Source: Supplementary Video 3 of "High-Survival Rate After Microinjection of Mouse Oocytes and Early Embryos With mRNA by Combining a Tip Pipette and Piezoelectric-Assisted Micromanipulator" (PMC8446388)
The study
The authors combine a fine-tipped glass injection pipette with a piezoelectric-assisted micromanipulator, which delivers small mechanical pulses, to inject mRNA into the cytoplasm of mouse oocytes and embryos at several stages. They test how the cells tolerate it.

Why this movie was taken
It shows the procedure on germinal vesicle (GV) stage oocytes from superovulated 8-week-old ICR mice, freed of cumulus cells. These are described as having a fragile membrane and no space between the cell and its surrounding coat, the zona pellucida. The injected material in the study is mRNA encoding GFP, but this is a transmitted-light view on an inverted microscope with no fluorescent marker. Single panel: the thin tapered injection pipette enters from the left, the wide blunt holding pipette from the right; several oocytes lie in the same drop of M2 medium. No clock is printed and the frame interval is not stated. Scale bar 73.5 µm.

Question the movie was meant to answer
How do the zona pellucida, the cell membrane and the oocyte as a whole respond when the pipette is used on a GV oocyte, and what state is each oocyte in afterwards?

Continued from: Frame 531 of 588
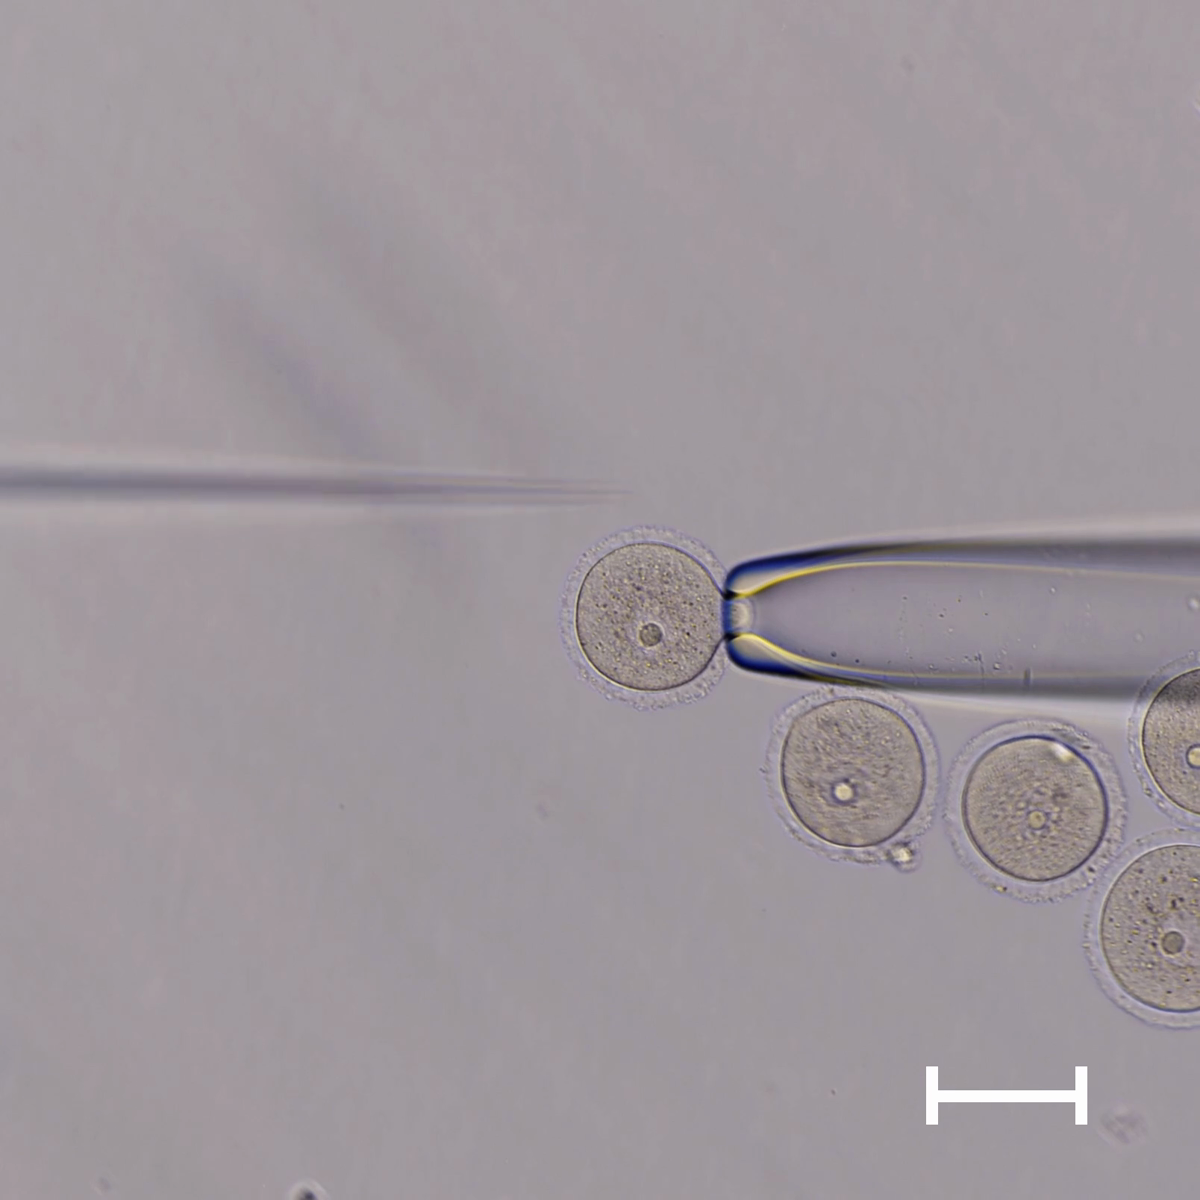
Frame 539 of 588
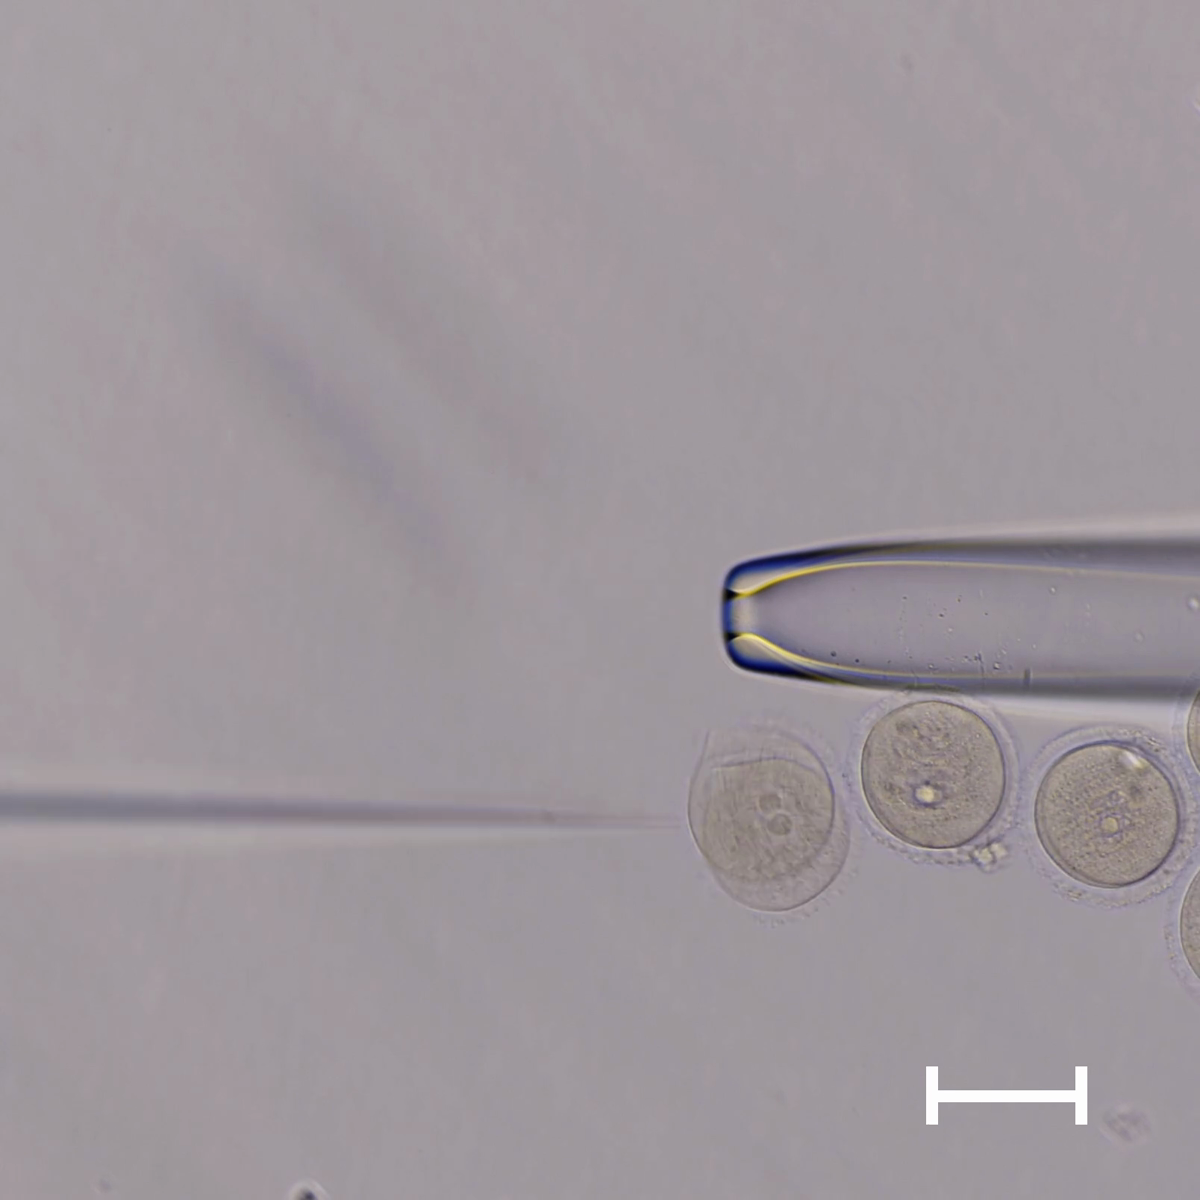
The fifth oocyte comes off the holder again as a cohesive body, so its membrane and cortex withstand another sideways load soon after treatment. The shaft presses on its flank while its far edge stays drawn out as a point toward the holder's mouth, then it slips free quickly and is carried in beside the fourth oocyte. It keeps a width of about 70 µm, with no visible plume of cytoplasm. The angular shoulder it now carries probably comes from that drawn-out point, a cone of membrane and cortex pulled by suction, although pressure from the shaft may add to it. The paired nucleoli and offset outlines are successive positions blended together, so recovery of its shape and any fine damage need a sharp view.

The fourth and third oocytes are shunted along and stay round, each about 68 µm across with one clear nucleolus and a closed boundary. The first and coarse-grained cells have moved almost out of view and cannot be judged. The holder is now empty, and all five oocytes have been treated.

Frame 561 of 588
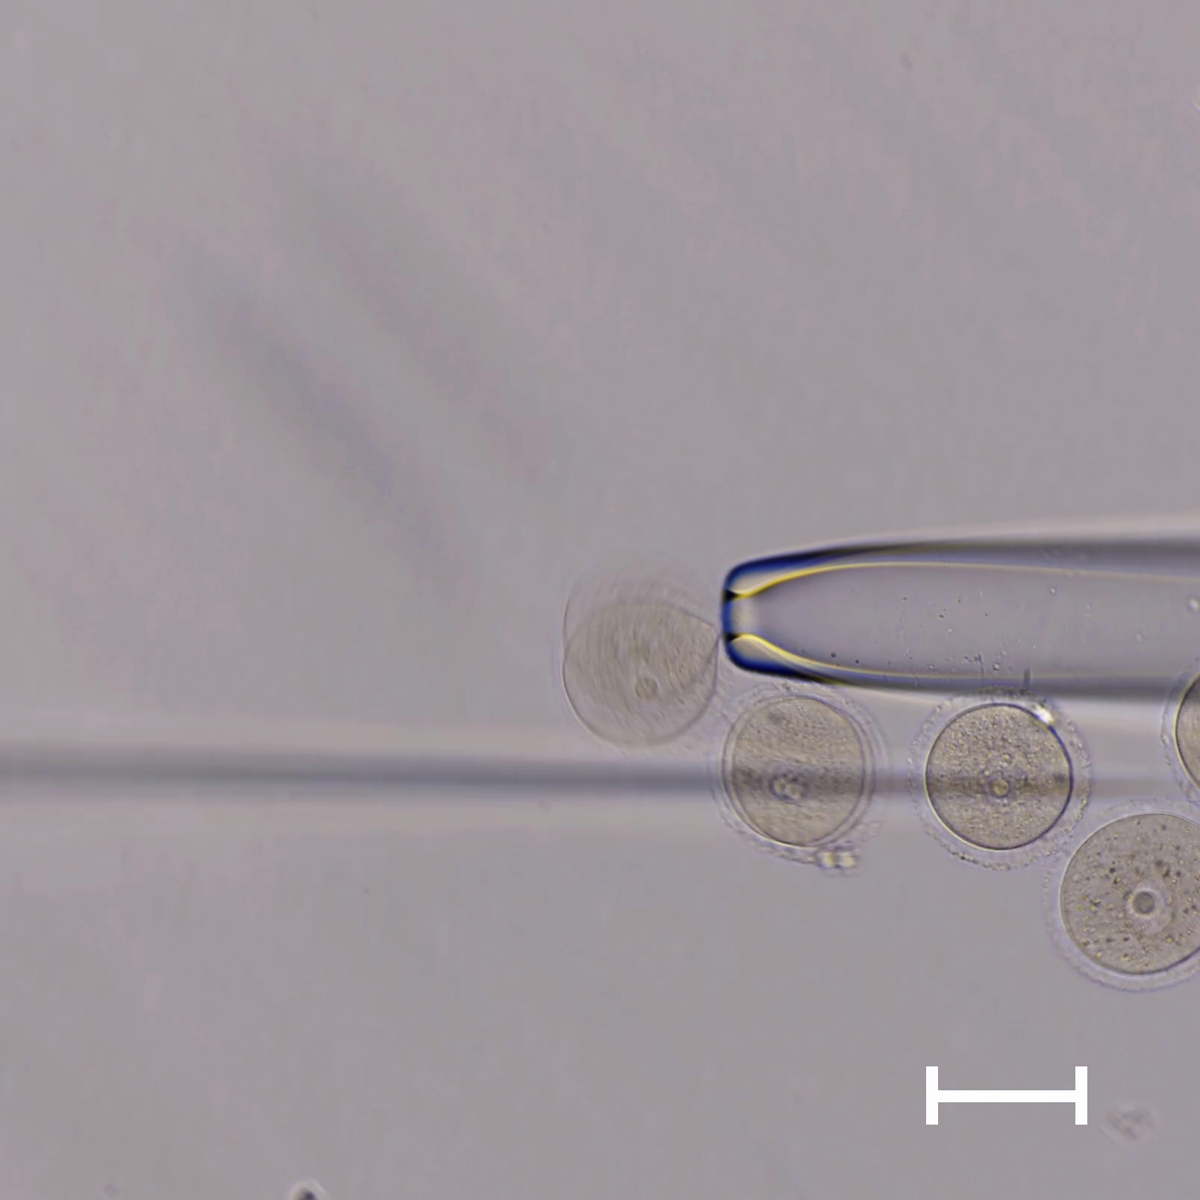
The fifth oocyte is intact but keeps a local deformation after release. Once motion stops, its cell edge is closed, with fine cytoplasm, one compact nucleolus and a peaked corner. The corner persists while the injection pipette is well away, then turns with the cell as the oocyte is rolled back toward the holder's mouth. This fits a cone drawn out by the holder's suction and relaxing slowly through the viscous cortex, as the fourth oocyte's corner did. Local cortical damage cannot be excluded, because full recovery is not yet seen.

The coarse-grained oocyte returns to view, round and about 76 µm high, with its granules retained and a clear zone around one nucleolus, so delayed rupture remains unsupported. The third and fourth are also closed; the dark band across them is the out-of-focus shaft sweeping the group, not a new injection. The first is mostly out of view.

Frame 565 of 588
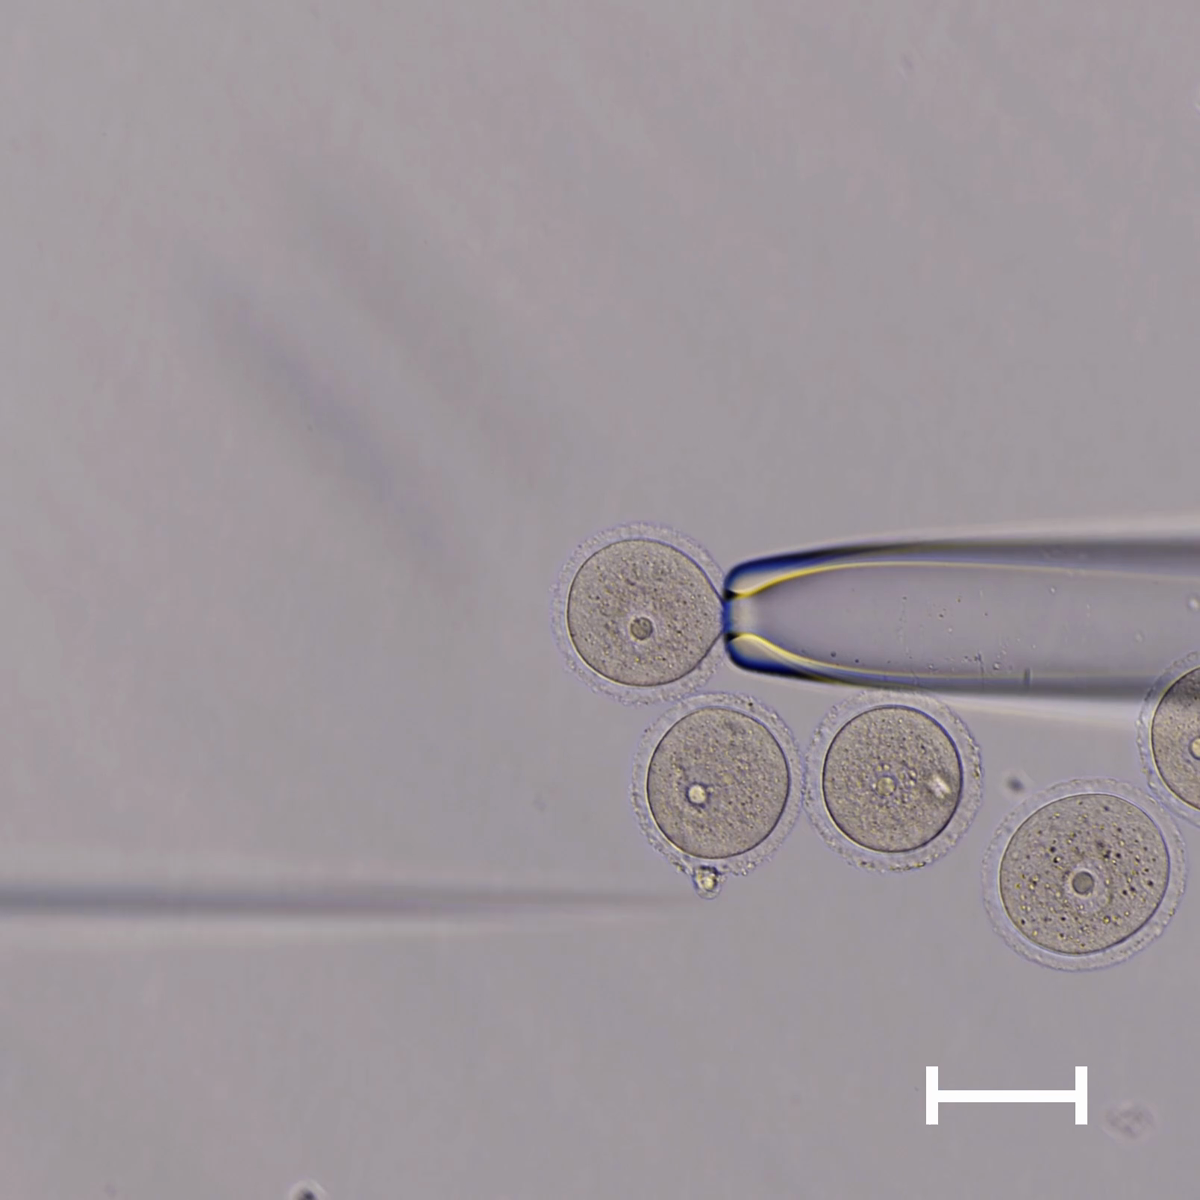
The fifth oocyte, now sharp, is intact with its germinal vesicle probably preserved: it has fine cytoplasm, one compact nucleolus, a closed boundary and no leak. It quickly settles at the holder's mouth and stays there, about 70 µm across the pipette axis, while its neighbours move, so suction has probably caught it again. Its edge still tapers to a small peak aimed at the mouth. That fits a tensed cortex drawn into a cone, but renewed suction may be maintaining it, so full recovery of the earlier corner cannot be judged.

The retreating shaft draws the other oocytes back toward the injection side. The fourth rolls modestly, carrying its zona fragments round, and the third turns until its bright surface particle overlies the cell. Both remain round, about 67–68 µm across, without rupture. The coarse-grained oocyte is still about 77 by 80 µm, with retained granules and a clear zone around one nucleolus. Only part of the first is visible, and it looks closed. Early survival is therefore well supported for four cells, but mRNA delivery and later competence remain untested here.

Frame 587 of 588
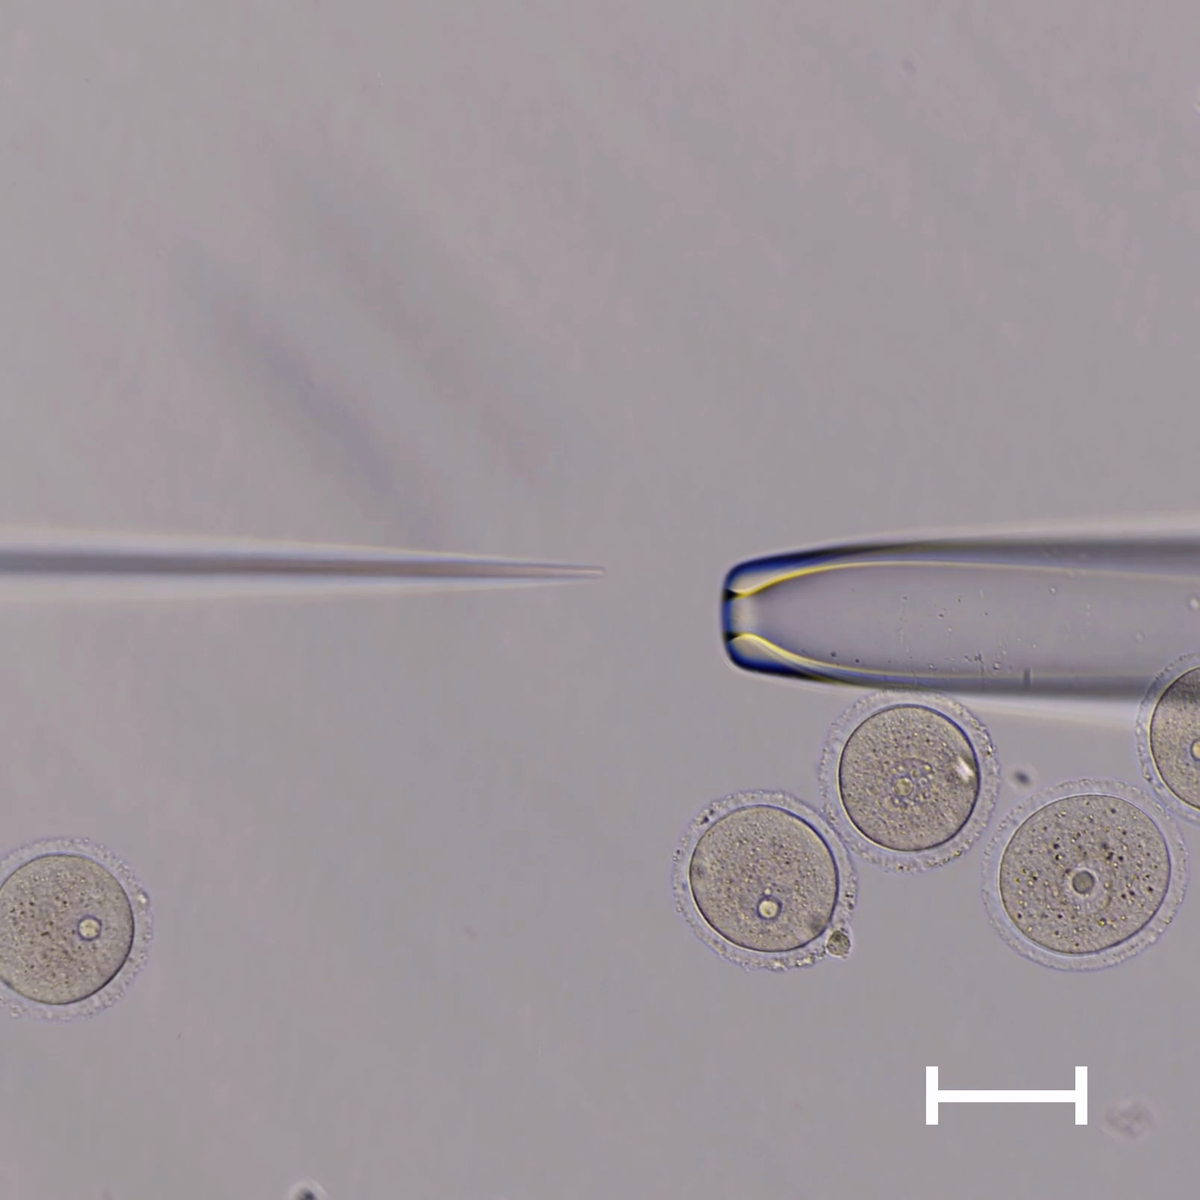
The fifth oocyte recovers its rounded shape after the holder expels it, so its peaked corner was probably a reversible suction deformation. It is flung away quickly, loses focus, then sharpens as it slows and probably sinks; its temporary paleness is therefore defocus, not lysis. It is round and closed while still wholly in view, and now, partly out of view, is about 71 µm high with fine cytoplasm and one compact off-centre nucleolus.

The fourth oocyte is displaced, probably by the expelled fluid or contact, and rolls through roughly 60° with its zona fragments, staying closed. The third turns slightly, and granules ringing its nucleolus now mark a zone about 24 µm wide, consistent with an intact germinal vesicle. The coarse-grained oocyte is unchanged; the visible part of the first looks closed. The third, fourth and coarse-grained cells are within about 1 µm of their diameters before treatment, so none has swollen detectably.

All five thus appear to escape immediate lysis: the zona yields locally, the membrane stretches and is probably pierced, and the cell then closes and rounds up. mRNA delivery and later maturation remain unproven here.

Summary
Five fully grown, prophase-arrested oocytes are treated in turn: first (frames 1–111), coarse-grained (129–259), third (263–321), fourth (325–473) and fifth (477–539). No clock or frame interval is given, so durations are unknown. Each cell responds in the same order. The zona flattens and lets the tip through, probably at a narrow hole. The membrane and actin cortex then cave into a hollow or funnel with the tip at its apex, sometimes for a long time; the cytoplasm keeps its volume, so the cell shortens along the push. Then, abruptly, the membrane springs back (near frames 71, 229, 302, 449 and 506) and slides along the shaft while the tip stays about 15–25 µm deep in the cytoplasm. The cell rounds up, partly with the tip still inside, probably driven by cortical tension and cytoplasmic pressure. The coarse-grained cell stayed flattened at 259 but was round by 321. Sideways sweeps off the holder caused no visible rupture, even in the fifth cell, which was swept off and recaptured (522–527). At 587 the third, fourth and coarse-grained oocytes are closed and round, each with a compact nucleolus, suggesting an intact germinal vesicle. The fifth, wholly in view just before, is too. Only part of the first is in view.

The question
The movie answers most of it. The zona yields locally and keeps its form. The membrane is very stretchable and is very probably pierced in all five cells, because it recoils while the tip stays put (303–313, 236–243, 450–466), which simple unloading cannot explain. Only a thin unbroken sleeve around the tip could mimic this. None visibly lysed, and round, leak-free cells after withdrawal (97–103, 318, 470, 518) suggest prompt resealing.

It does not show whether mRNA entered: there is no label, and the third, fourth and coarse-grained cells, measured free before and after, are within about 1 µm of their starting diameters. Resealing is inferred. Delayed death, translation and meiotic competence are beyond this movie, and no uninjected control remains.

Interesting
1. The coarse-grained oocyte differed before treatment: it was about 77 µm, with scattered granules, and later recovered its shape slowly. Altered organelles or lipid and a softer cortex are possible; in other work about 36% of oocytes in a natural population measure as too soft (PMC7125192). The difference is clear, but its cause is a guess and it is one cell. Stain lipid, mitochondria and viability, and measure cortical tension by micropipette aspiration.

2. The fourth and fifth oocytes carried peaked corners after holding (477; 542–565) that later disappeared (531; 587). In the fifth, the point forms toward the holder's mouth as the cell is pulled off (536–538), so suction probably draws the cortex into a slowly relaxing cone, perhaps through cortex–zona attachments. Reversibility is well supported, the attachments are not. Vary suction without injecting, with labelled actin and membrane.

3. The membrane resisted for very different times before it gave way: about 35, 58, 10, 89 and 8 frames in the order treated. Cortical stiffness or microvilli could set this, but tip placement and the timing and strength of pulses may explain it, so confidence is low. Record pulses with the video, co-inject dextran to time entry, and compare with measured tension.

